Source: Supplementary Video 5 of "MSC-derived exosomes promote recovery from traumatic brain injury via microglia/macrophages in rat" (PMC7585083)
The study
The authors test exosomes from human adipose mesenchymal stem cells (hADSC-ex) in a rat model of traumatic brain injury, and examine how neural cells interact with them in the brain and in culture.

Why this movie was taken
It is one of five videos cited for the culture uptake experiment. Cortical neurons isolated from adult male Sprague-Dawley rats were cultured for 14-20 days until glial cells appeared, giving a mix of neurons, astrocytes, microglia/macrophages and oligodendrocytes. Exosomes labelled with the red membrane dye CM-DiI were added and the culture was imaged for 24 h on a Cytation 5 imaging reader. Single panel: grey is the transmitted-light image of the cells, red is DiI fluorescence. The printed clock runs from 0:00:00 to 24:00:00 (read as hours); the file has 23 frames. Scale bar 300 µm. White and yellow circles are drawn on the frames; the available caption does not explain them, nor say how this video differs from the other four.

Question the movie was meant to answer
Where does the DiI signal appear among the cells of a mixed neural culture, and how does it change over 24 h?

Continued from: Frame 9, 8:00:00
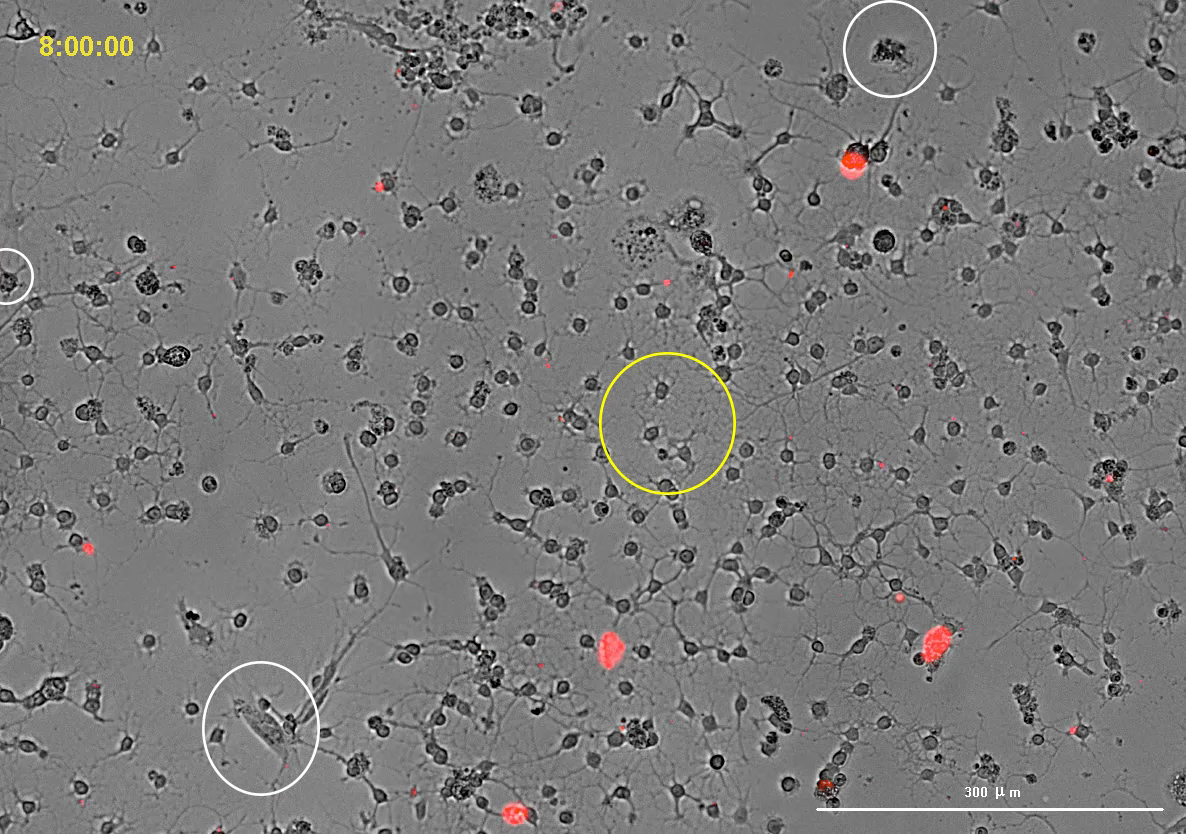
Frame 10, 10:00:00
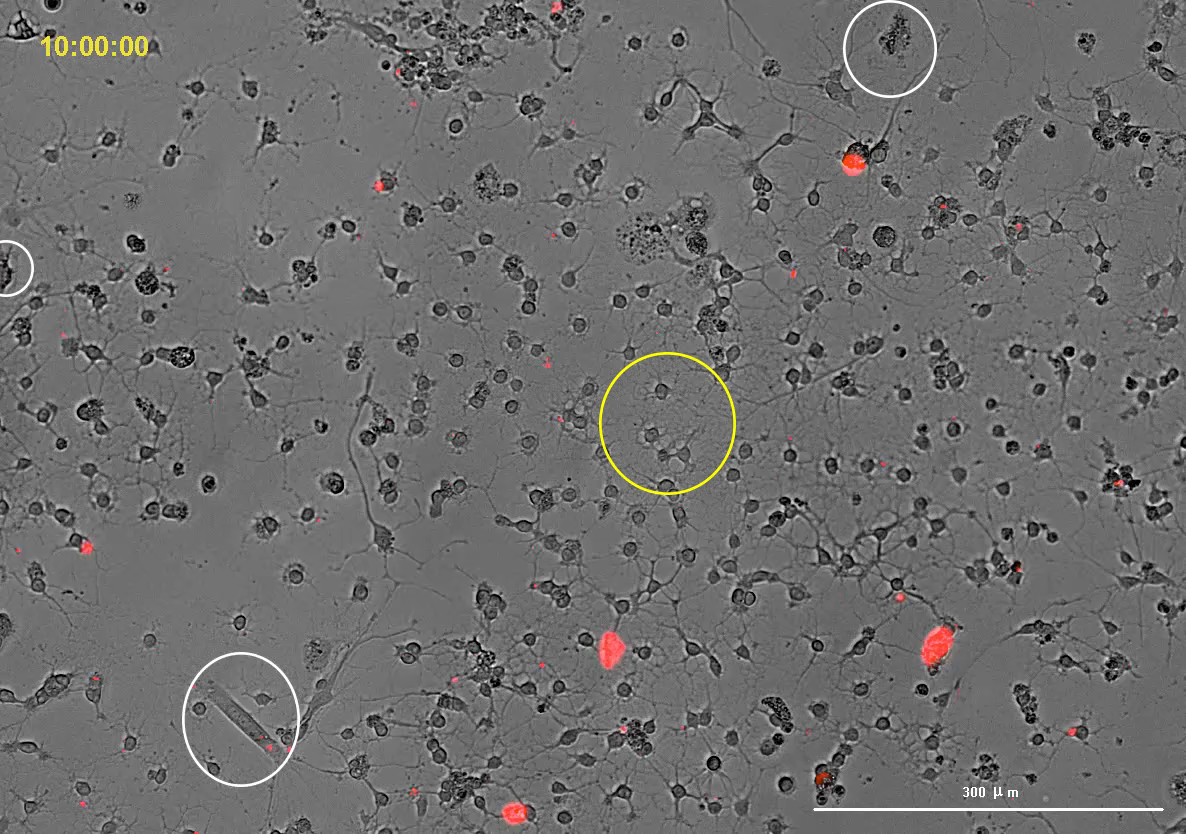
The lower white-circled cell now shows its first clear association with several pieces of exosome dye. Within two hours it stretches from a spindle into a smooth strip about 90 µm long, with DiI spots over its lower end and another by its upper tip. At clock 8 only a faint spot lay by its lower process, which I overlooked. A crawling phagocyte could capture dye as it sweeps over the dish, and the spots over its body fit early uptake, though surface attachment remains possible. So smooth and flat a shape also keeps an astrocyte possible.

The debris-bearing granular cell has left its place, and a similar unlabelled one lies about 100 µm away, probably the same cell. Between them, a cell with a long process moves its soma about 27 µm toward that process, as migrating neural cells can, without taking DiI. The right-edge carrier keeps its load, the large deposits stay put, and the yellow-circled neuron-like cells remain unlabelled.

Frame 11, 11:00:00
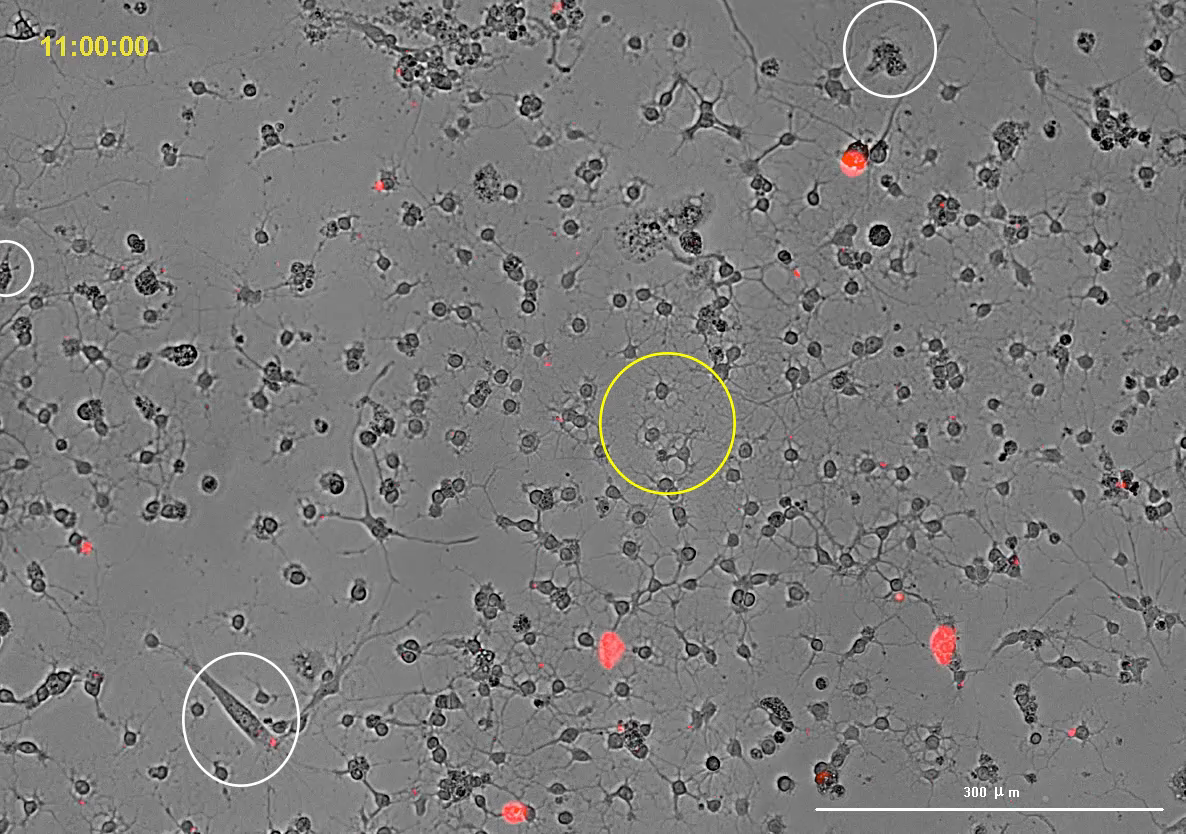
Cells can apparently shift even the large exosome-dye deposits. Above the scale bar, a small unlabelled cell seems to travel about 25 µm in an hour and now adjoins the lower end of a large DiI-bright body, which turns about 30° from slanted to nearly upright. Adhesion and pulling, by this cell or by the granular material already attached, would explain the turn; a loaded cell reshaping is also possible. This body therefore fits my "settled, stays put" description less well. The DiI spot that lay beside the small cell's process scarcely moves and now lies under its soma, so the cell probably came to the dye rather than carrying it.

The lower white-circled cell tapers from a strip into a spindle with a long, thin process behind its broad end. DiI persists at that end, which supports lasting capture, but the upper-tip spot is no longer clear, so contact there probably did not hold. The long-processed cell near it extends a new process about 80 µm with little further soma movement, as a cell exploring its surroundings might. The yellow-circled neuron-like cells remain in place and unlabelled.

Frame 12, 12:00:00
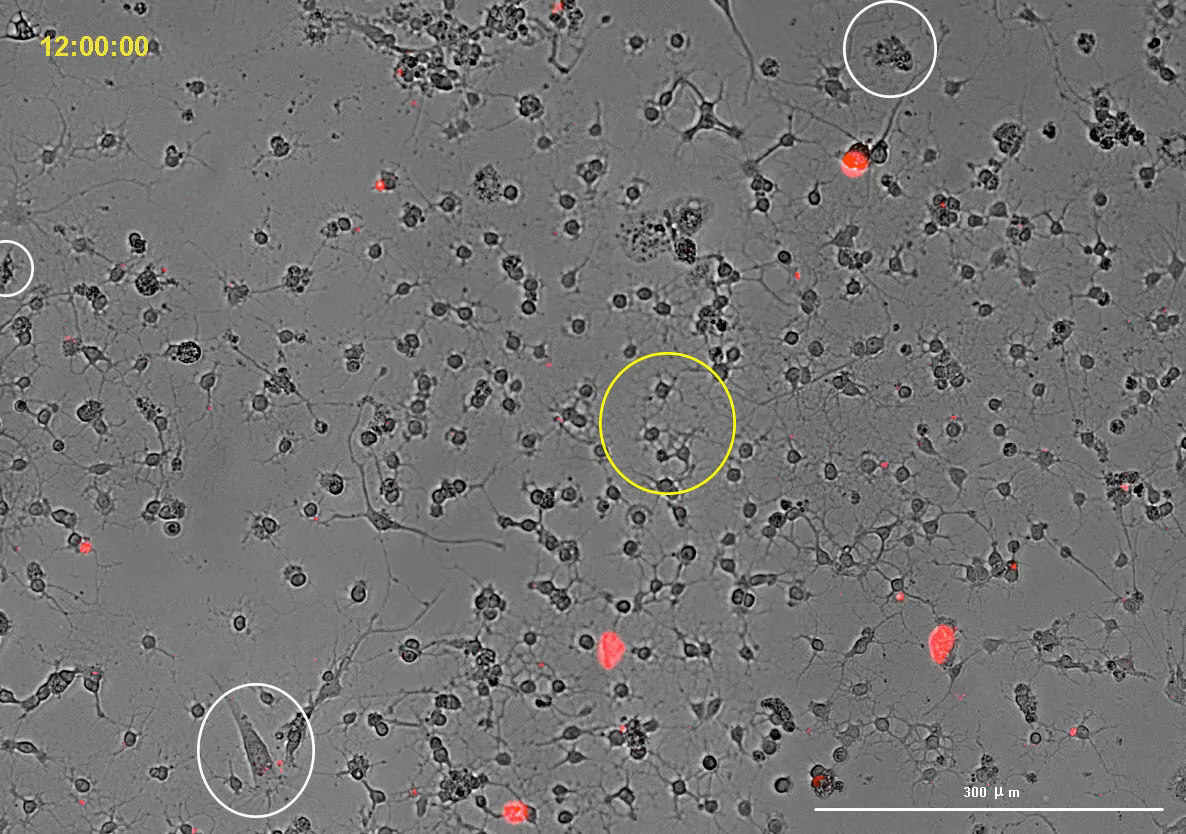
The lower white-circled cell now appears to keep only part of the exosome dye it gathered. It swings toward upright, draws in most of its long trailing process and crawls on with its broad end in front. Faint DiI specks over that end travel roughly 30 µm with it, which favours internalised or firmly bound material. The brightest spot shifts only about 20 µm and now lies outside the cell's edge, so my earlier case for lasting capture there was too strong: that piece was probably surface-held and dragged, then left behind.

A granular, unlabelled cell seems to move about 55 µm onto two small cells beside this track, perhaps a phagocyte inspecting them, although it too carries no clear DiI. The long-processed cell lengthens its right-hand process by about another 25 µm, so its outgrowth continues, more slowly. The large deposit above the scale bar tips back by about half its turn while the small cell still touches its lower end, so it is being rocked rather than steadily rotated. The DiI beneath that cell is now free of it and scattered, so that contact did not become a load. The yellow-circled neuron-like cells remain unlabelled.

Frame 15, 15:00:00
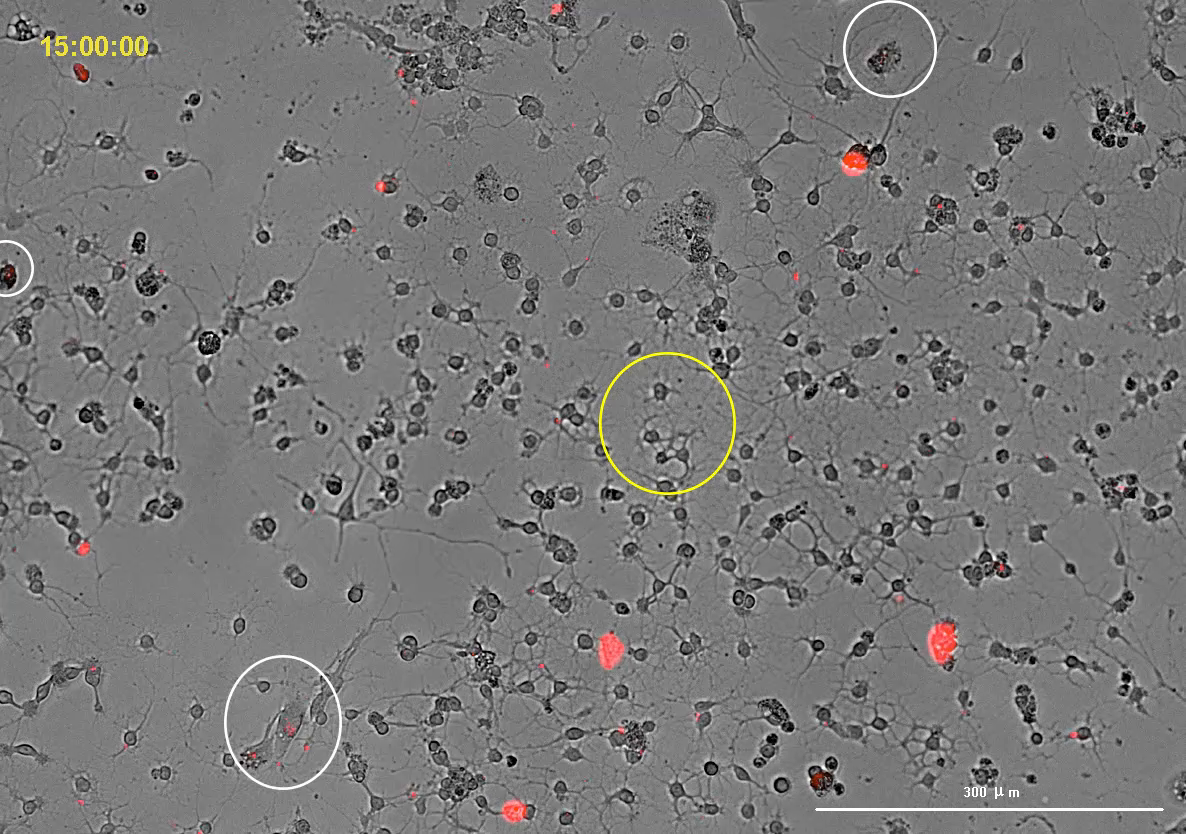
The lower white-circled cell now carries exosome dye well inside its outline, its strongest evidence of uptake so far. It spreads into a triangle, drifts lower and flattens, then comes back up about 40 µm in the last hour, with DiI clustered near its middle. Gathering of endosomes or lysosomes there would explain this, though dye on its upper surface would look similar. A granular body at its lower end also bears DiI. The piece it left behind has shifted roughly 25 µm and stays near the lower tip of a neighbouring spindle cell, which may have captured it.

The left-edge circled body shows clear DiI only now. A dark DiI-bearing body also appears abruptly at upper left, so settling or dying-cell fluorescence remains possible in both.

The long-processed cell does not follow its right-hand process: that process keeps growing to clock 14 and then thins, while the soma moves about 30 µm away from it and the upward process shortens. The longest process is therefore not the leading one. The yellow-circled neuron-like cells remain unlabelled.

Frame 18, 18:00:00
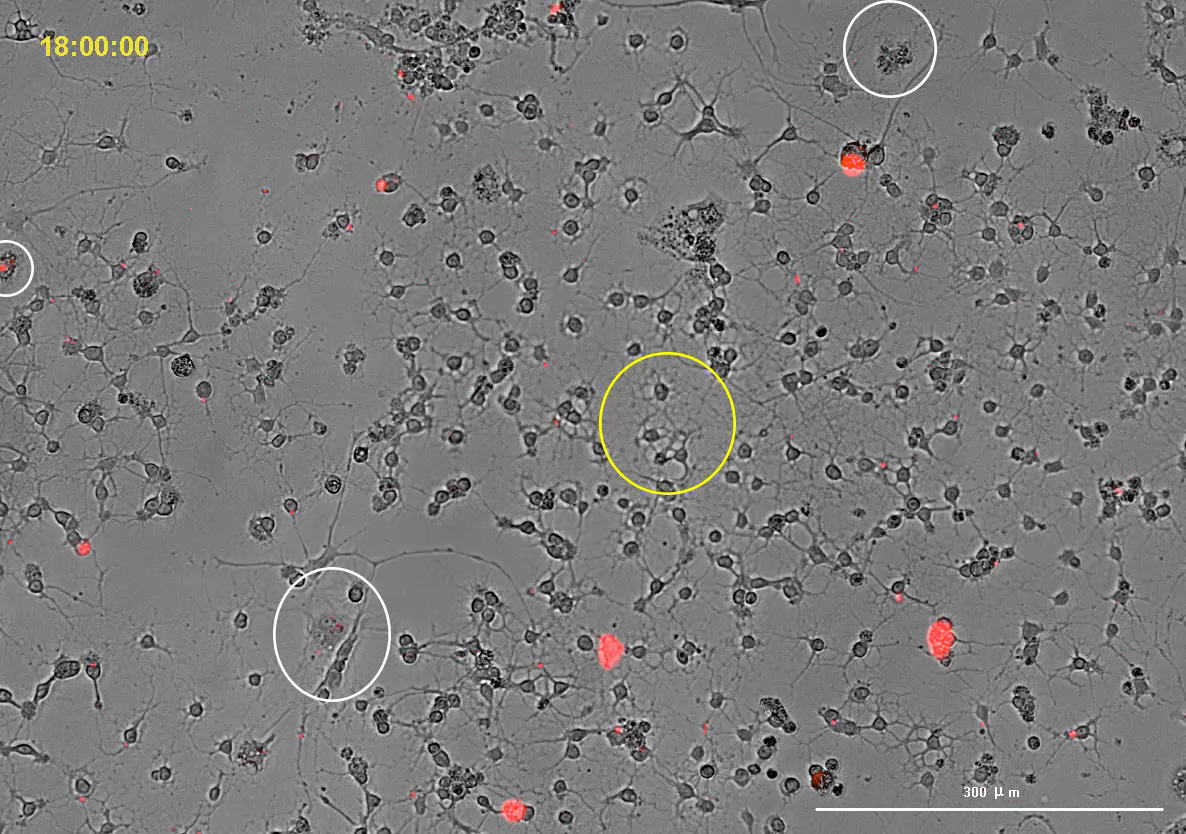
The lower white-circled cell now behaves as a mobile carrier of exosome dye. It crawls about 65 µm in the first hour and about 20 µm in the second, then slows to under 15 µm and spreads into a thin sheet. Its DiI specks travel with it and stay near its granular centre, which fits lysosomes or late endosomes near the nucleus; microglia in culture do send DiI-labelled brain vesicles to such compartments (PMC10313565). Their signal falls by roughly half or more as the cell flattens, so loading is not simply increasing; dispersal, focus or breakdown could explain that, and dye bound to its upper surface is not excluded. A further spot at its trailing edge ends nearer the middle, perhaps by inward transport.

The DiI-bearing granular body at its lower end stays behind and reshapes, so it was a second, probably phagocytic, loaded cell. The abandoned piece remains on a thin process there. The left-edge body keeps its dye, whereas the upper-left one is gone within an hour, so it was probably floating.

Two neuron-like cells at left have held a spot at the soma margin for hours in nearly the same place, which may be only surface binding; the yellow-circled ones remain unlabelled. The long-processed cell extends a new leftward process while its soma moves about 40 µm.

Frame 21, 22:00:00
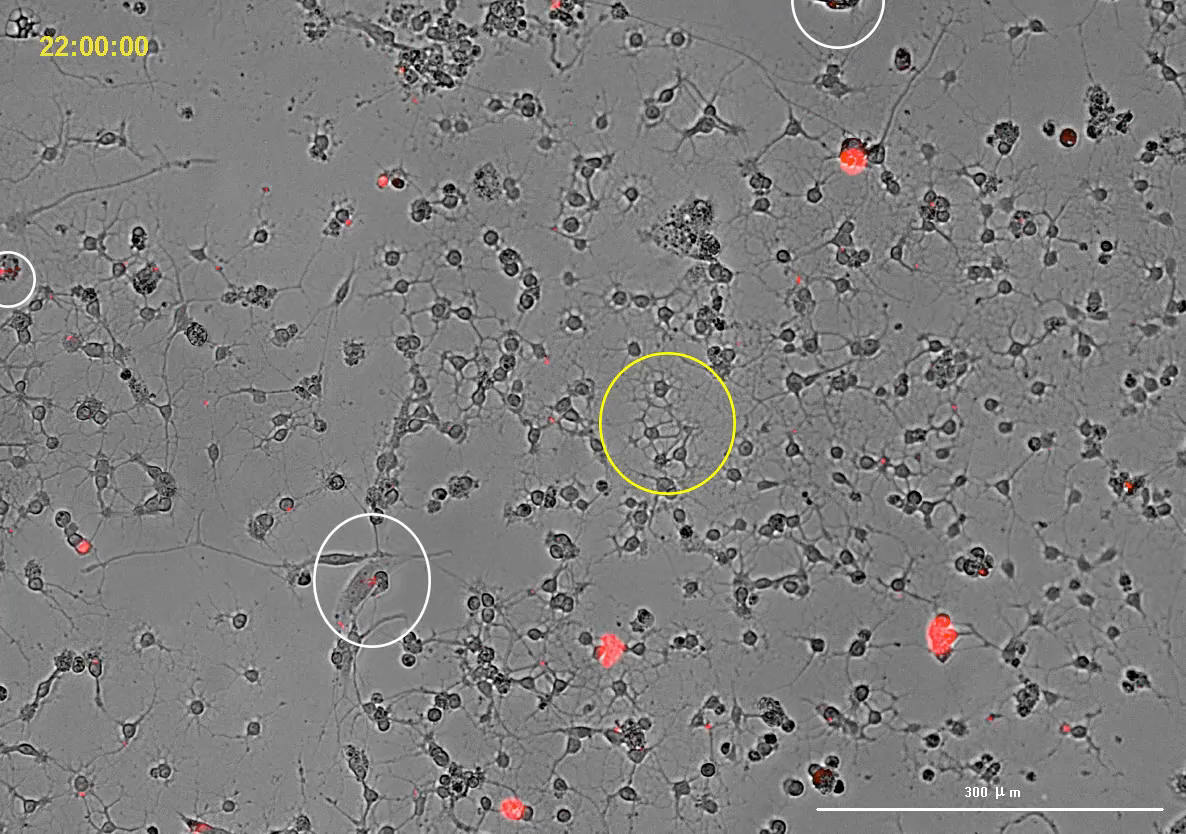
The lower white-circled cell keeps its exosome dye while it handles another body. It narrows from a thin sheet into a spindle by clock 20; by clock 21 it touches a small rounded cell or dying body that lay nearby, and over the last hour the two shift together about 20 µm. The rounded body carries a small DiI spot at its own edge, so it may bring dye with it. DiI in the spindle now concentrates at the contact, with a spot left at the lower end. A phagocyte gripping or engulfing it would fit, though overlap is possible; the off-centre dye weakens my lysosomes-near-the-nucleus reading.

The granular loaded cell left behind earlier has gone from its place; a similar DiI-bearing cell lies about 100 µm away at clock 20, then elongates about 40 µm farther on, probably the same mobile carrier. At clock 22 a cell with strong DiI at the lower edge lies over an older deposit, so it need not be that carrier.

In the upper circle, a dark, rounded DiI-bearing body sits at clock 20 where the granular cell had been; granular bodies then remain at that spot while the circle shifts to another body at the frame edge, so continuity is unproven.

The long-processed cell extends its leftward process about 115 µm and begins branching there while its rightward one shortens, its soma almost still. The yellow-circled neuron-like cells remain unlabelled.

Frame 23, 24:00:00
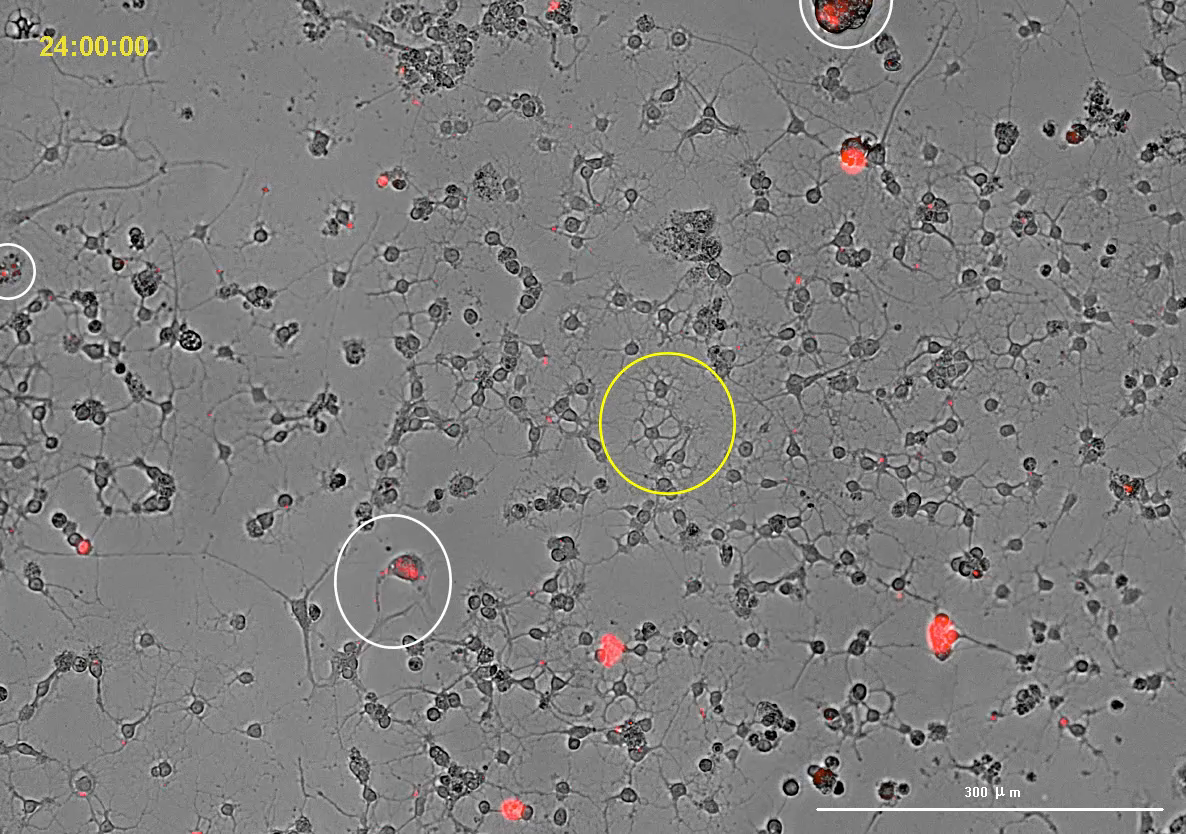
The lower white-circled cell ends the day with exosome dye concentrated in its rounded body, the strongest evidence of uptake here. Within an hour it tapers around the small rounded cell, and bright DiI forms a crescent around that body, as an engulfing cup would. By clock 24 the neighbour is no longer separate, and DiI fills much of a compact body about 30 µm across, with specks along a thin trailing process. The displayed signal rises about fourfold over these two hours, more than rounding that merely stacks existing endosomes would readily give, so added dye-bearing material is likely; overlap is not excluded.

The body in the upper circle re-enters the field, about 50 µm wide and heavily DiI-labelled. The smaller granular bodies stay outside the circle where the earlier cell was, one with a DiI spot, so the large body is probably a different cell or a dying clump.

The long-processed cell moves its soma about 35 µm, then 18 µm, behind its lengthening leftward process, so migration follows the new polarity after a delay. It carries no clear DiI.

The yellow-circled neuron-like cells remain unlabelled. Over 24 h, visible dye favours a few phagocyte-like cells and deposits, though some other neuron-like somata keep a spot at their margin, without markers to confirm identity.

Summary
In this mixed culture, a network of neuron-like cells shares the dish with motile, phagocyte-like cells that gather exosome dye slowly and unevenly. Large DiI deposits are present by clock 1 and mostly stay put, though one turns about 30° around clock 11, apparently moved by cells or by its own reshaping. From clock 5, a granular cell or cluster near the right edge carries a DiI spot. It seems to gather a chain of dying cells around clock 7, then stays almost still from clock 10 with its dye.

The lower white-circled cell crawls for hours with little lasting dye, contacts several pieces by clock 10, drops one by clock 12, and carries DiI well inside its outline from clock 15. That signal dims as it flattens by clock 18, then rises about fourfold between clocks 22 and 24, as a smaller body at its margin ceases to be separate. Endocytosis or phagocytosis would explain this loading. The heavily labelled body in the upper circle at clock 24 is probably not the earlier cell, because granular bodies remain at the earlier place. The yellow-circled neuron-like cells show no clear DiI after clock 0.

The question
The movie answers partly. DiI appears in large deposits, on granular clumps and in a few phagocyte-like cells. Most neuron-like cells show no clear signal, but some keep spots at the soma margin for many hours; one near the lower right holds a deposit from clock 6 to 24. Cell-associated DiI becomes more concentrated late, most clearly in the lower white-circled cell, though not steadily. Clock 0 is a weak baseline because the circled cells already bear small spots and the view then shifts.

The bias toward phagocyte-like cells fits other work, in which microglia took up DiI-labelled brain vesicles more efficiently than astrocytes and sent them to endosomes and lysosomes (PMC10313565). In a companion movie of scattered, rounded cells, many are brightly labelled by clock 12, while a similar haloed deposit sits on bare dish, which favours settled aggregates. Identity here is inferred from shape. Without optical sections or a dye-only control, the movie cannot separate internalised exosomes from surface-bound vesicles, free dye or autofluorescence; related lipophilic dyes can reach cells without any vesicles (PMC5699187). Uptake below detection in neurons is not excluded.

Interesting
First, the lower white-circled cell may load partly second-hand, by engulfing a dye-bearing body around clocks 22–24; DiI forms a crescent around that body at clock 23. Confidence is moderate, because overlap would look similar. Confocal imaging with a lysosome reporter, an Iba1 stain and a block of phagocytosis would test it.

Second, the long-processed, unlabelled cell repeatedly changes polarity. Its soma moves away from its long right-hand process by clock 15, turns, then follows a new leftward process by clock 24. The movement is clear; the identity is not. It could be a migrating progenitor or glial cell. Live nuclear and centrosome labels, then staining for doublecortin, Olig2 and GFAP, would show which cell it is and how it moves.

Third, connections among neuron-like cells thicken between clocks 5 and 24, and one group at left draws into a tight ring. The yellow-circled somata keep almost the same spacing while their connections thicken, so bundling does not require the somata to move. Neurite tension is likely in the ring, though weakening adhesion would also do this; confidence is moderate. Cutting neurites, altering the substrate and omitting exosomes would separate these causes.

